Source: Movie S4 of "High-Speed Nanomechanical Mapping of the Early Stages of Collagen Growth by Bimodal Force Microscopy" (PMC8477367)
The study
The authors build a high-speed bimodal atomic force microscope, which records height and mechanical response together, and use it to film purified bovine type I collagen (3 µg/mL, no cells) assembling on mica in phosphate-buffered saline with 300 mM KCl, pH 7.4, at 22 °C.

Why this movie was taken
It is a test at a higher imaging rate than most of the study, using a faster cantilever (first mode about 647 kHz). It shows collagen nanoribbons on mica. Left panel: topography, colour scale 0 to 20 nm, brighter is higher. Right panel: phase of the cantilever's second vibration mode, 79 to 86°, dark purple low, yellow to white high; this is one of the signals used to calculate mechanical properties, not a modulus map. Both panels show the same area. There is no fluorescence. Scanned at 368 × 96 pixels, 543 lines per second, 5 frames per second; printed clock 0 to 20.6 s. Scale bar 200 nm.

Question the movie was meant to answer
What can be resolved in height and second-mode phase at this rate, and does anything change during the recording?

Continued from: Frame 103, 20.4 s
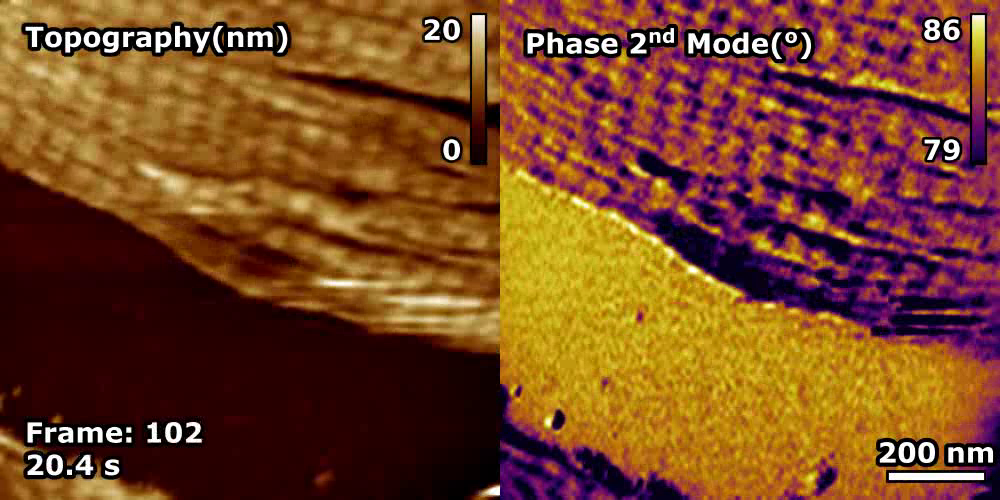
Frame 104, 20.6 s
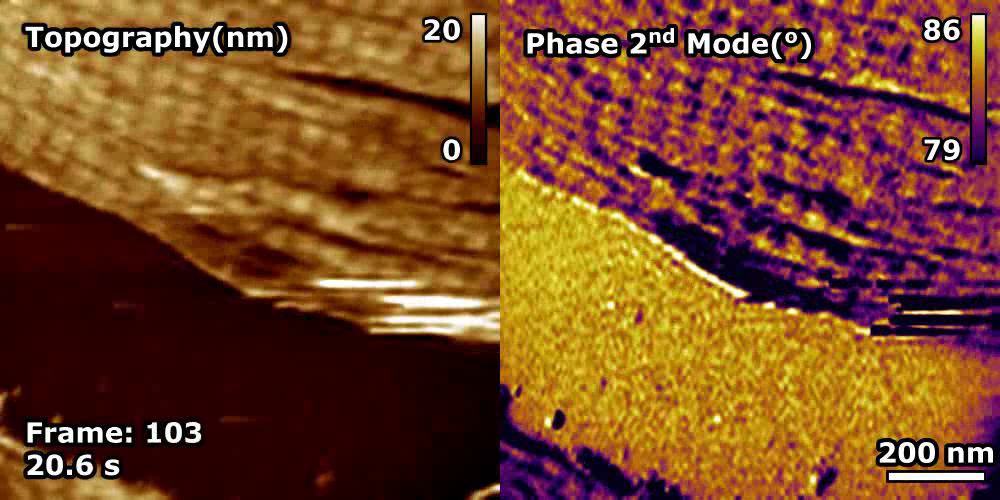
The loosened edge of the sheet is failing in the zone reached by the last scan, and nothing shows a separate earlier step: the streaks lie on the same scan lines as the weaker ones at 20.4 s, which were this pass diluted by averaging. They now saturate the height scale, close to 20 nm or above, with very low phase alongside. A 1.5 nm helix lying flat cannot stand that high, so either a strand is lifting and catching the tip, or the feedback briefly loses the surface. The sheet's outline there is ragged and stepped and lies about 20 nm inside its former margin, as if outer collagen were pulled in, stripped or poorly tracked. The cleft behind stays widened and the filament does not return to its old place.

At the second assembly's border, a short protrusion about 11 nm high appears beside a small particle in this last scan, so material still extends there; one scan cannot show whether it stays.

The banded interior, far upper cleft and mobile aggregate hold still. Over 20.6 s, both channels resolve loosening at a packing defect, shifting adsorbates and a transient addition to the second assembly, but no lasting growth of the sheet; the tip's role in the loosening remains open.

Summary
Triple-helical collagen molecules pack side by side through many weak contacts into a sheet about 7 nm high, without cells or enzymes. Its cross-rows repeat every 62-67 nm, which fits D-banding. The sheet's interior and far upper cleft hold from 0.0 to 20.6 s, so well-packed helices are firmly held, while poorly packed edges and adsorbates move.

On the mica, small particles bind, vanish and reoccupy nearby or identical sites. A larger aggregate lands near 2.2 s, creeps, jumps nearly 50 nm within about one scan at 10.6-10.8 s and repeatedly reshapes. A short tail recurs on its sheet-facing side, and a longer track runs from there at 15.2 s. At the second assembly, a lobe about 7 nm high appears at 11.8-12.2 s, holds until about 13.8 s and has almost withdrawn by 16.6 s.

A marginal strand beside a cleft bows outward by about 15 nm at 12.2-12.8 s, then partly eases. From 19.0 s, low phase spreads along this edge, the bulge passes along it and the cleft filament shifts by 20.0 s, probably as side contacts fail. Tall streaks cut across it in the last scan (20.6 s). No lasting addition to the sheet is visible.

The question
The movie answers this partly. Resolution is clear: at five frames per second, height shows strands, clefts and the bowed edge (6.4 and 19.4 s), while phase separates collagen from mica and shows cross-rows and small adsorbates more sharply. The displayed images behave as running averages of about three scans, so an event in three successive frames can be one pass, and the fastest events are blurred.

Change is also clear: the aggregate moves and reshapes (6.4 against 12.0 s), the second assembly gains and loses a lobe (12.2 against 16.8 s), and the edge loosens (12.0 against 19.4 s). The final streaks (20.6 s) could be a lifted strand or lost feedback. Phase alone cannot establish stiffness, and the tip's role in moving collagen remains unresolved.

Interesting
First, loosening starts at an existing cleft and later extends along the edge, so packing defects may seed unzipping. The loosening is fairly certain; spontaneous unzipping is not. Repeat at lower tip force and with pauses between scans: tip-driven loosening should depend on force and scan number. Cross-linked collagen should resist it.

Second, the aggregate stretches before it jumps, and carries a thin tail. It could be a tangle of a few flexible helices failing to align. The reshaping is clear, but its identity is a guess. Collagenase treatment or labelled collagen could test identity; changing scan direction would test dragging.

Third, the second assembly's lobe stays only a few seconds. Docking may usually reverse before enough contacts form, or a loose end may have slid in from beyond the field. The sheet's lack of growth says little: in another recording from this study, a young ribbon took about a minute to widen by 20 nm, so 20.6 s would give less than one scan line at that pace. Add fresh collagen during longer recordings and measure arrivals and dwell times.

